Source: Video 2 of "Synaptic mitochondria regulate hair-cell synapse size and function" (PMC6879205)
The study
The authors image living zebrafish larvae to test what calcium in mitochondria does at the ribbon synapses of lateral-line hair cells, in developing and in mature cells. Hair cells sit in clusters called neuromasts.

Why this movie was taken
It records calcium without any stimulus in a developing neuromast, 3 days post-fertilization, seen top-down in a paralysed larva with no drug treatment mentioned. The same cells are shown in two panels. Left: GCaMP6sCAAX, a membrane-localized calcium sensor used to report presynaptic calcium. Right: MitoRGECO1, a calcium sensor in the mitochondrial matrix. Grey is the sensor's fluorescence image; the overlaid colours (yellow through red to dark red) mark a rise in signal above baseline (∆F), redder meaning larger. Single plane, swept-field confocal, acquired at 0.2 Hz for 900 s; the movie shows one frame per 25 s, with the time printed (25 s to 875 s). The scale bar length is not given for the movie (5 µm in the matching figure).

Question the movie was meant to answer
Without stimulation, does calcium change in either compartment, in which cells and when, and how do the two panels compare?

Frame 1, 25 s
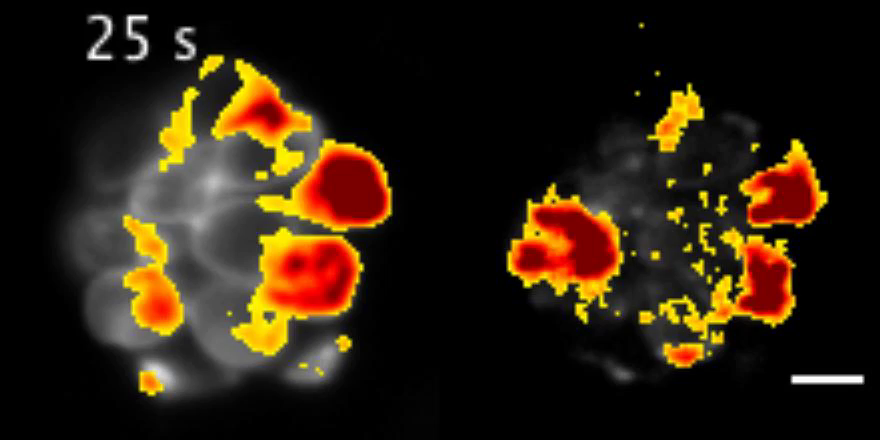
Several hair cells in this developing neuromast are already active without a stimulus, and calcium is raised in both compartments, though not always in the same cells. The neuromast is a rosette of hair cells surrounded by supporting cells, seen here from above. Known from other work: in immature lateral-line hair cells, spontaneous opening of transduction channels in the bundle drives CaV1.3 channels at the presynapse to open (PMC9112283), and stimulated hair cells also load calcium into mitochondria, more slowly than the cytosol (PMC6345563). Uptake is expected through the mitochondrial uniporter (MCU). The recording asks whether spontaneous membrane calcium reaches the matrix.

Two neighbouring cells at one edge show strong rises in both GCaMP6sCAAX and MitoRGECO1, as expected if entering calcium is passed to mitochondria. A cell at the top of the rosette has a membrane rise with a small matrix patch. On the opposite side, one or two cells have heavily loaded mitochondria but only a strip of membrane signal along their inner edge; matrix calcium may have outlasted an earlier influx, or their sensor, the brightest at rest, may exaggerate the rise. A cell just below them shows a moderate membrane rise with only flecks of matrix signal. Many central cells stay near baseline at the membrane. One frame cannot establish which compartment rose first.

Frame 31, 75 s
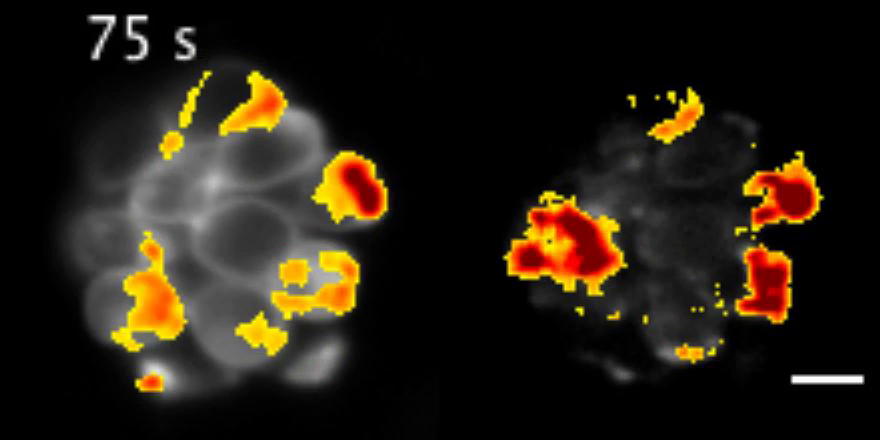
Membrane calcium falls in the two strongly active neighbours while their mitochondria stay loaded, so the compartments change at different rates. GCaMP6sCAAX falls first in the lower cell, already weaker at 50 s and patchy by 75 s. The upper cell stays near maximal until 50 s, then shrinks to a smaller hot region. This staggered decline suggests that influx weakens on each cell's own schedule. A cell at the top of the rosette also weakens. Probably fewer CaV1.3 channels are open, so plasma-membrane pumps can outpace entry; a hot region in each cell shows that influx has not ended.

MitoRGECO1 remains high in both neighbours, with only modest losses, probably because matrix efflux is slow or some uptake continues; saturation at the top of the display could hide part of a fall. This supports the idea that matrix calcium can outlast a peak of influx, and could explain the opposite side's loaded mitochondria, which persist with little matching membrane signal. The cell below them keeps its moderate membrane rise without comparable matrix loading, so uptake does not simply mirror the membrane signal.

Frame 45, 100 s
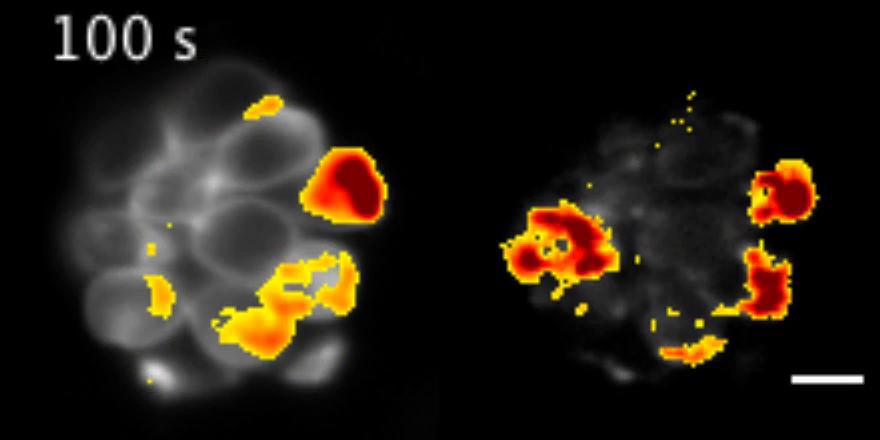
Calcium is rising again at the membrane of the upper active neighbour, so its earlier fall was a dip within continuing activity. Its GCaMP6sCAAX signal spreads back across most of the visible cell while MitoRGECO1 stays high, so renewed influx, probably through CaV1.3 channels, may be helping to keep its matrix loaded.

Activity is also shifting between cells. The cell at the bottom of the rosette, next to the lower neighbour, gains a broader membrane rise, and a thin strip of matrix signal grows along its outer edge, consistent with modest mitochondrial uptake. On the opposite side, the cell with the moderate membrane rise loses most of it without its mitochondria ever loading strongly.

The top cell's weak signals fade in both compartments, so a small matrix load can clear within about 25 s. The strongly loaded mitochondria on the opposite side persist with little membrane signal, perhaps because a larger load takes longer to extrude.

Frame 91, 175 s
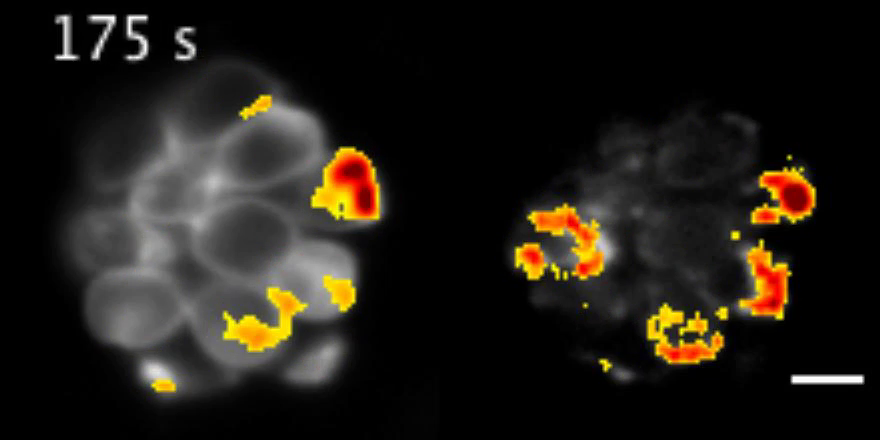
Membrane calcium is coming and going in short bouts, while mitochondrial calcium changes more slowly. The lower neighbour's GCaMP6sCAAX signal rises again across most of the cell at 125 s and is patchy by 150 s, so its earlier fall was also a pause. The bottom cell peaks next, at 150 s, then weakens. A small peripheral cell beside it flares at 125 s and largely recovers within 25 s, with only flecks in MitoRGECO1, so a brief rise may be too short to load the matrix. In other developing lateral-line hair cells, single spontaneous events average about 14 s (PMC9112283), so a longer bout here may be several events.

In the bottom cell, matrix signal grows from a strip into a broken ring, even as the membrane signal drops by 175 s. This suggests that uptake can continue after a bout peaks.

The mitochondria on the opposite side lose most of their signal, with almost no membrane activity there, and both active neighbours' mitochondria decline over the same 75 s. Slow efflux would explain this, but a shared, steady fall in the three sites with the brightest MitoRGECO1 could also come from bleaching or focus drift.

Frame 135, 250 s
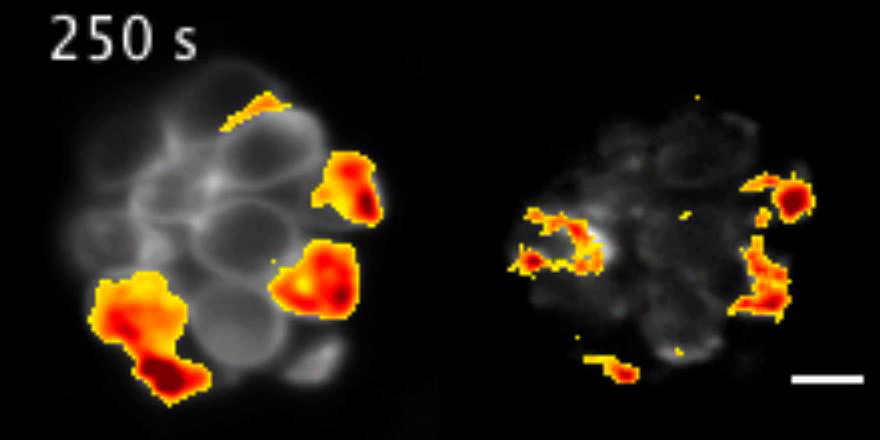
A new round of membrane activity begins in different cells, and the mitochondria follow it unevenly. A small peripheral cell, probably the one that flared at 125 s, reaches a near-maximal GCaMP6sCAAX rise by 225 s. Its matrix signal is only flecks then but a stronger patch by 250 s, consistent with uptake lagging influx. The larger cell beside it joins at 250 s without matrix loading, as in its earlier bout. Their sequence could reflect local signalling or coincidence.

The lower neighbour is nearly quiet at the membrane at 200 and 225 s, and its matrix load weakens. Both signals rise at 250 s, linking renewed influx to reloading. The upper neighbour peaks in both at 200 s, then declines.

The bottom cell's matrix ring almost vanishes by 200 s as its membrane signal ends, weakening my idea of lasting accumulation. The opposite-side mitochondria hold a patchy load without visible membrane activity, so their earlier loss has stalled and slow efflux alone may not explain them.

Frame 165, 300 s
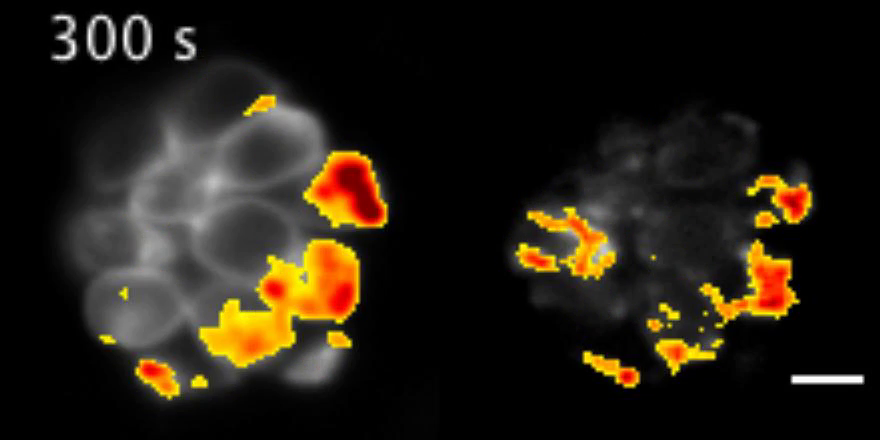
Activity is passing between cells again, and the bottom cell gives a clear case of the matrix following the membrane. Its GCaMP6sCAAX signal is at baseline at 250 s, patchy at 275 s and broad by 300 s. MitoRGECO1 shows only flecks at 275 s, then patches at the cell's outer edge, consistent with uptake once influx has built up, probably through MCU.

The upper neighbour falls almost silent at the membrane at 275 s and rebounds to near maximal by 300 s. Its matrix load drops by more than half during the pause and only partly recovers, so mitochondria do not simply smooth over a gap of this length; they lose calcium when influx pauses and regain it more slowly. The lower neighbour stays active in both compartments.

The small peripheral cell's matrix signal peaks at 275 s, then shrinks as its membrane bout fades. The larger cell beside it returns to near baseline after at least 25 s of activity without matrix loading, so brevity alone may not explain weak uptake; its influx may be too small, or its mitochondria out of plane. The opposite-side mitochondria remain loaded without membrane activity.

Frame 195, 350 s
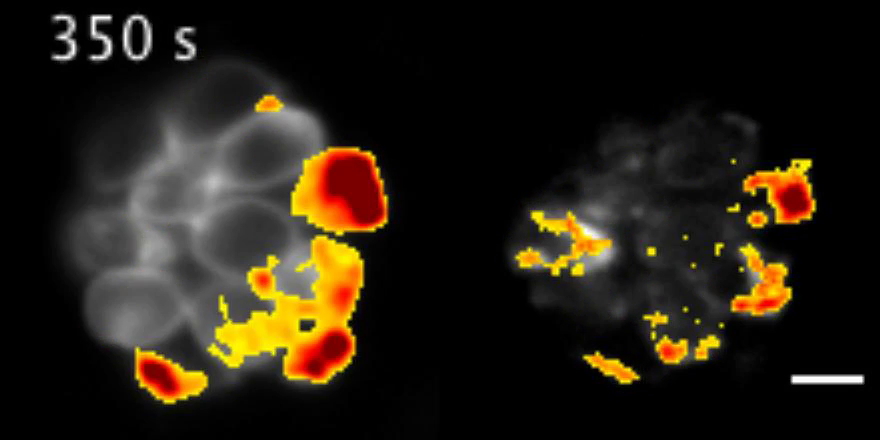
Membrane calcium surges in three cells at the rosette's margin, but only two of them show matching matrix loading. The upper neighbour's GCaMP6sCAAX rise grows steadily to near maximal across the cell, and MitoRGECO1 intensifies alongside it, consistent with sustained influx refilling mitochondria that had weakened by 300 s. The small peripheral cell starts another bout by 325 s while its matrix signal is still falling; the matrix recovers only by 350 s, again suggesting that uptake lags influx.

A different peripheral cell, beneath the lower neighbour, climbs from a fleck to near maximal over 50 s with no visible matrix rise. Weak influx cannot explain this mismatch; delayed uptake, low MCU activity or mitochondria outside the plane could.

The lower neighbour's membrane rise collapses at 325 s to an outer rim and an inner hotspot, then partly returns. Its matrix load follows, falling by about half and then partly recovering, so here the matrix tracks the membrane within the 25 s sampling. The bottom cell stays modestly active, and the opposite-side mitochondria shed a little more signal without membrane activity.

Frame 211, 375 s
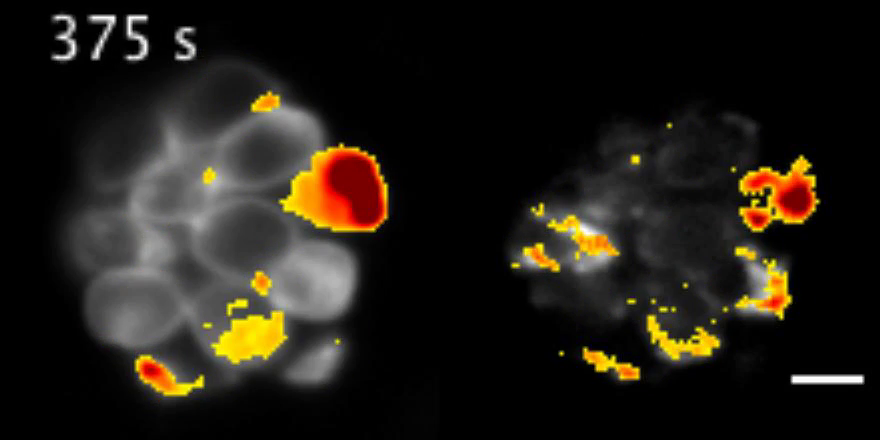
Two adjoining cells end their membrane calcium bouts within the same 25 s. The lower neighbour's GCaMP6sCAAX rise disappears except for a small spot on its inner edge, and the peripheral cell beneath it drops from near maximal to almost baseline, so even a large rise can be cleared quickly once influx stops, probably by membrane pumps. The upper neighbour stays near maximal, so the shutdown is local; shared timing could reflect a common signal or coincidence.

The lower neighbour's mitochondria lose about half their load but keep the rest, again outlasting influx. The peripheral cell still shows no matrix rise, making delayed uptake less likely. Its resting MitoRGECO1 fluorescence is barely visible, so out-of-plane mitochondria or scarce sensor could hide uptake.

In the upper neighbour, matrix calcium spreads into larger patches under sustained influx. The bottom cell's matrix patches spread into an arc along its outer edge but lose their hot spot, so under its modest membrane rise the load is held, not increased. The small peripheral cell's membrane bout wanes while its matrix signal holds steady.

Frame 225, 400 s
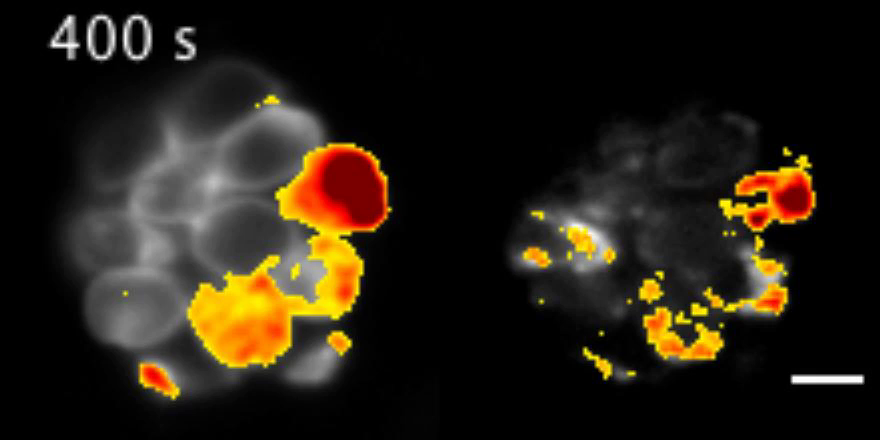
The bottom cell moves from a modest membrane rise into a full bout, and its mitochondria load further at the same time. GCaMP6sCAAX signal, confined to part of the cell at 375 s, now covers nearly all of it, while the MitoRGECO1 arc strengthens and gains patches toward the rosette's centre. This fits greater influx driving more uptake, probably through MCU.

The lower neighbour restarts after about 25 s of membrane silence, so its shutdown was another pause. Its rise forms a crescent, strongest on the outer side away from the bottom cell, which gives little support to calcium simply spreading between the two. Its matrix load has barely changed, perhaps because uptake lags. The peripheral cell beneath it regains only a hotspot.

The upper neighbour remains near maximal in both compartments. The small peripheral cell's mitochondria lose much of their load as its membrane bout shrinks, and the opposite-side mitochondria weaken further without membrane activity, consistent with efflux outpacing uptake.

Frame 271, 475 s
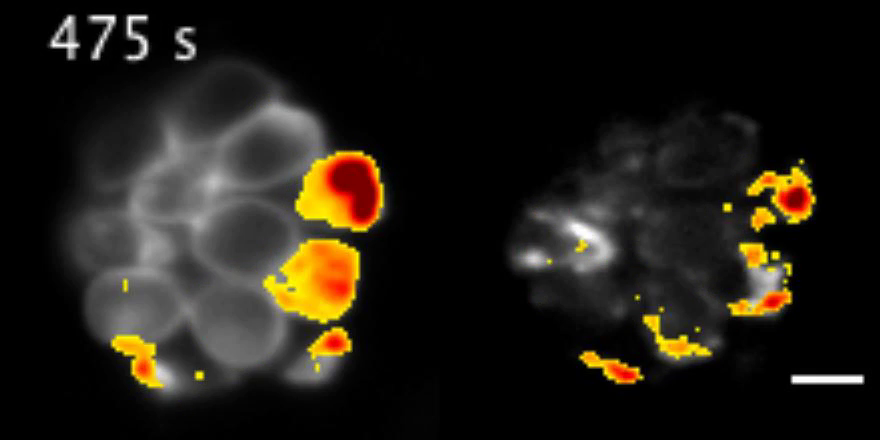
The bottom cell completes a bout, and its mitochondria again lag the membrane. Its GCaMP6sCAAX rise is broad through 425 s, patchy at 450 s and gone by 475 s. MitoRGECO1 strengthens into a near-complete ring at 425 s and still leaves a thin outer strip at 475 s, consistent with uptake during influx and slower efflux afterwards. Stimulated hair cells likewise show slower rise and decay in the matrix than in the cytosol (PMC6345563).

The small peripheral cell shows the clearest lag: its membrane rise is near maximal at 425 and 450 s, but its matrix signal is strongest at 475 s, when most of the membrane rise has gone.

The lower neighbour and the peripheral cell beneath it surge together at 425 s, but only the lower neighbour stays broadly active, so any shared trigger does not set bout length. The peripheral cell's flare again brings no visible matrix rise. The upper neighbour's signals decline steadily in both compartments, its matrix load by about half.

The opposite-side mitochondria finally return almost to baseline by 425 s. A slowly emptied calcium load fits, but so does gradual loss of signal from their bright sensor.

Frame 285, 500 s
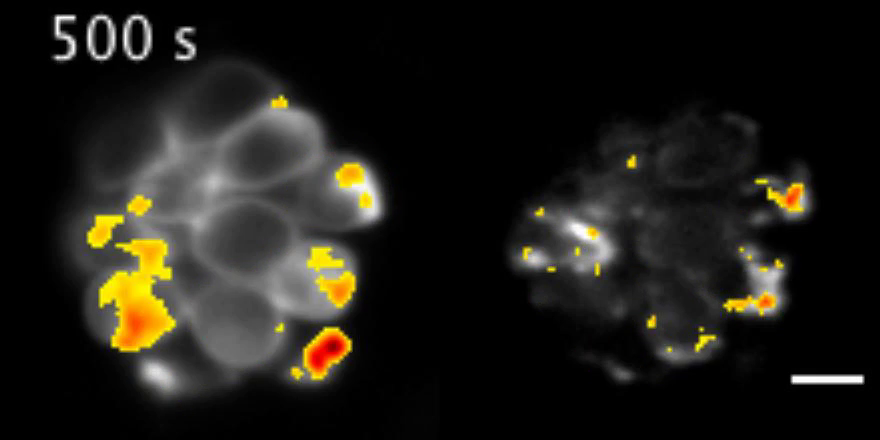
Membrane activity shifts from the two active neighbours to other cells at the rosette's edge. The upper neighbour's GCaMP6sCAAX rise collapses from near maximal to two small spots and the lower neighbour's breaks into patches, so influx has probably ended in most of each cell, with pumps clearing the calcium. Their MitoRGECO1 signals fall steeply in the same 25 s and leave only small hot spots, so here most of the matrix load goes as fast as this sampling can show.

The small peripheral cell falls to baseline in both compartments. Its strongly loaded matrix clears within 25 s, which weakens the idea that larger loads necessarily take longer to extrude; efflux or continued uptake probably differs between cells.

The larger cell beside it starts a moderate bout, and membrane patches appear in the adjoining opposite-side cells. Mitochondria there show only scattered flecks, too little to call uptake yet. The peripheral cell beneath the lower neighbour flares strongly as that neighbour quiets, again without matrix loading, so their activity is not locked together. The bottom cell's leftover matrix strip breaks into flecks.

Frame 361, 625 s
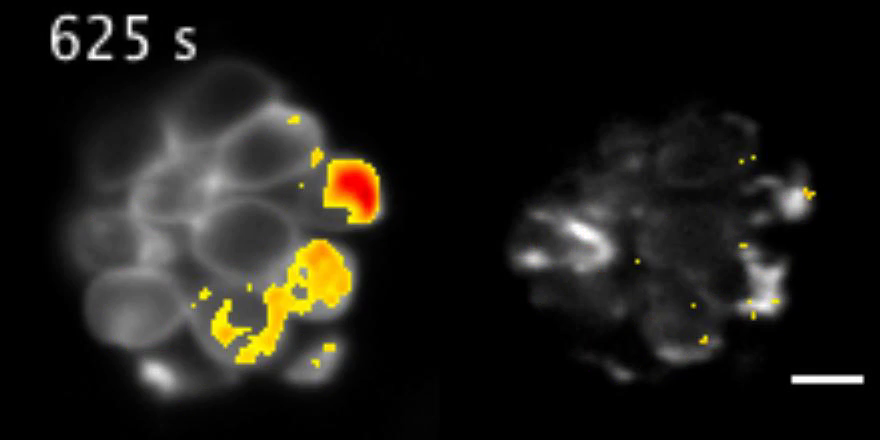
Activity thins to single cells, then several cells restart at the membrane first. By 550 s the opposite-side bout and the larger cell's have ended, a brief rise along the outer edge of the cell beside the upper neighbour is fading, and the upper neighbour shows a partial rise. At 575 s only the small peripheral cell is active, and at 600 s only the peripheral cell beneath the lower neighbour. MitoRGECO1 shows no rise anywhere at either time. Even scattered flecks vanish, although every earlier frame had some, so the baseline was probably taken here. The rosette may truly have quietened, with efflux catching up, but a steady elevation at this time would be invisible.

At 625 s the upper neighbour, lower neighbour and bottom cell resume membrane activity together, with only flecks in their matrix. This fits uptake lagging influx, though the near-synchrony could be chance; neighbouring hair cells are usually poorly correlated (PMC9112283).

The peripheral cell beneath the lower neighbour peaks at 550 s with a small matrix patch at its position, so its mitochondria may take up some calcium after all. The bottom cell's matrix arc briefly returns at 525 s without membrane activity in that frame, perhaps after influx outside the sampled moment or plane.

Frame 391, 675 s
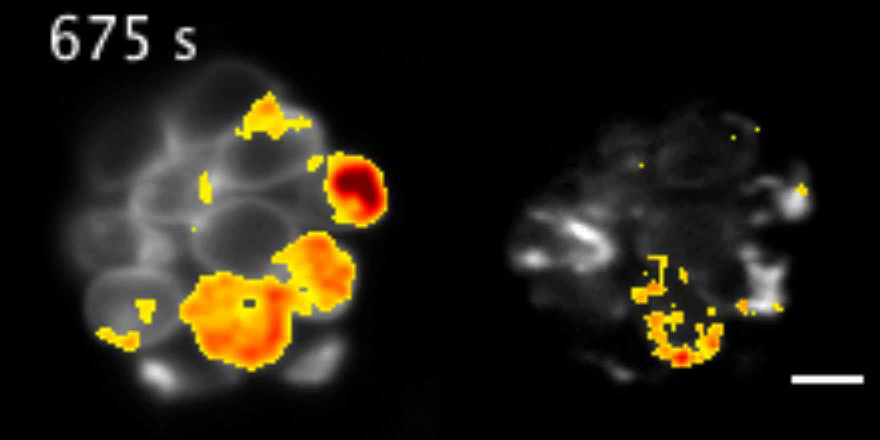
The bottom cell enters a sustained membrane calcium bout, and its mitochondria load progressively behind it. GCaMP6sCAAX rises from patches at 625 s to the whole cell at 650 s, then eases slightly by 675 s. MitoRGECO1 goes from flecks to an outer arc, then spreads into a broken ring with patches toward the rosette's centre. Matrix calcium spreading while the membrane signal softens fits continuing uptake, probably through MCU.

The upper neighbour falls silent at 650 s, then rebounds to near maximal by 675 s, while the lower neighbour stays active and strengthens, so their joint restart did not keep them synchronized. Both show little beyond matrix flecks, although earlier bouts accompanied heavy loading. The bottom cell shows that the matrix sensor can still report a load. Interrupted influx or reduced uptake could explain the quiet neighbours, but their brighter MitoRGECO1 may also have lost enough signal through bleaching to hide a rise, so a change in coupling is not established.

The cell beside the upper neighbour gains a modest membrane rise along its outer edge without clear matrix loading.

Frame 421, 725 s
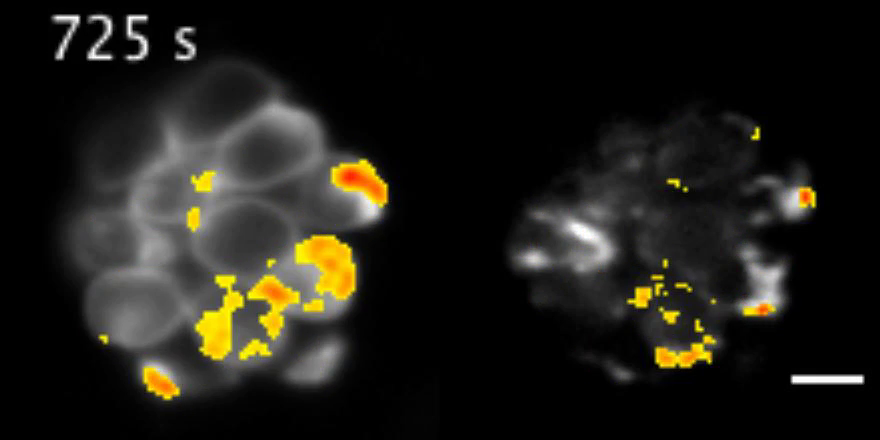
Six hair cells are active together at the membrane at 700 s, but this overlap breaks up within 25 s. The larger cell beside the small peripheral cell goes from patches to a strong, nearly cell-wide GCaMP6sCAAX rise and back to baseline by 725 s. The cell beside the upper neighbour follows the same course along its outer margin. Such brief bouts probably reflect CaV1.3 openings followed by rapid pumping. Neither cell loads its matrix beyond flecks, though their dim MitoRGECO1 could hide modest uptake.

The bottom cell's membrane rise breaks into patches by 725 s. Its matrix ring is nearly unchanged at 700 s, under a still broad membrane rise, and falls by about half by 725 s, so matrix and membrane decline together.

The upper and lower neighbours recede to partial membrane rises, yet each shows a small matrix patch at its edge by 725 s. Delayed, local uptake is possible, but patches on the rim of bright mitochondria could also come from a slight shift against the baseline image. The small peripheral cell starts another bout at 700 s and remains active, so far without matrix loading.

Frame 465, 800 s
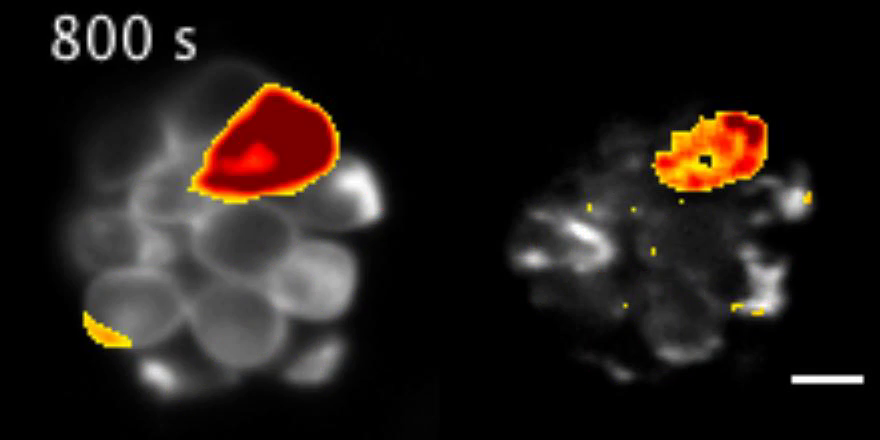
A previously modest cell, the one beside the upper neighbour, erupts in both compartments while the rest of the rosette quiets. At 775 s it has only partial GCaMP6sCAAX patches and matrix flecks; by 800 s membrane calcium is near maximal across the cell and MitoRGECO1 rises through most of its interior, strongest toward the outer margin. The shared 25 s window hides any lag. Much larger influx, probably through CaV1.3, may have passed the level at which MCU opens; in other systems MICU1-MICU2 keep it shut until cytosolic calcium crosses a threshold (PMC7434445). The idea that dim sensor hid this cell's uptake is weakened: its mitochondria can report a large load, so its earlier bouts probably loaded them little.

The lower neighbour and bottom cell end their membrane bouts by 775 s. Both still hold matrix patches at 750 s; the bottom cell's then clear, consistent with matrix calcium outlasting influx. The lower neighbour's thin edge persists, but a rim this narrow on bright mitochondria could be a small shift. The upper neighbour goes silent at the membrane as the adjoining cell erupts, so the surge is cell-specific.

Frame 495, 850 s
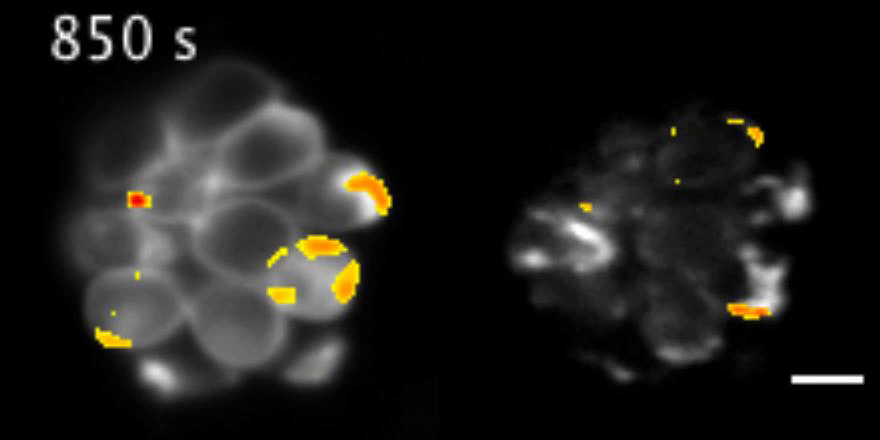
The erupting cell beside the upper neighbour shuts down, and its matrix calcium clearly outlasts the membrane rise. Its GCaMP6sCAAX signal falls from near maximal to a weak, broken ring by 825 s, while MitoRGECO1 stays high, still strongest toward the outer margin. By 850 s the membrane is at baseline and only matrix flecks remain at that margin. This fits influx stopping first, with pumps clearing the cytosol and matrix efflux, probably through sodium-calcium exchange, following once uptake ends. A large load emptying within about 25 s again shows that load size alone does not set clearance time.

The larger cell beside the small peripheral cell has a short, partial membrane bout, again without matrix loading. The upper and lower neighbours resume weak membrane activity by 850 s. In the lower neighbour, the leftover matrix edge thickens into a stronger strip, but its growth began at 825 s, when the membrane showed only flecks, and the rest of its mitochondria stay at baseline. Local uptake is therefore possible but weakly supported; a slight shift of bright mitochondria would look the same.

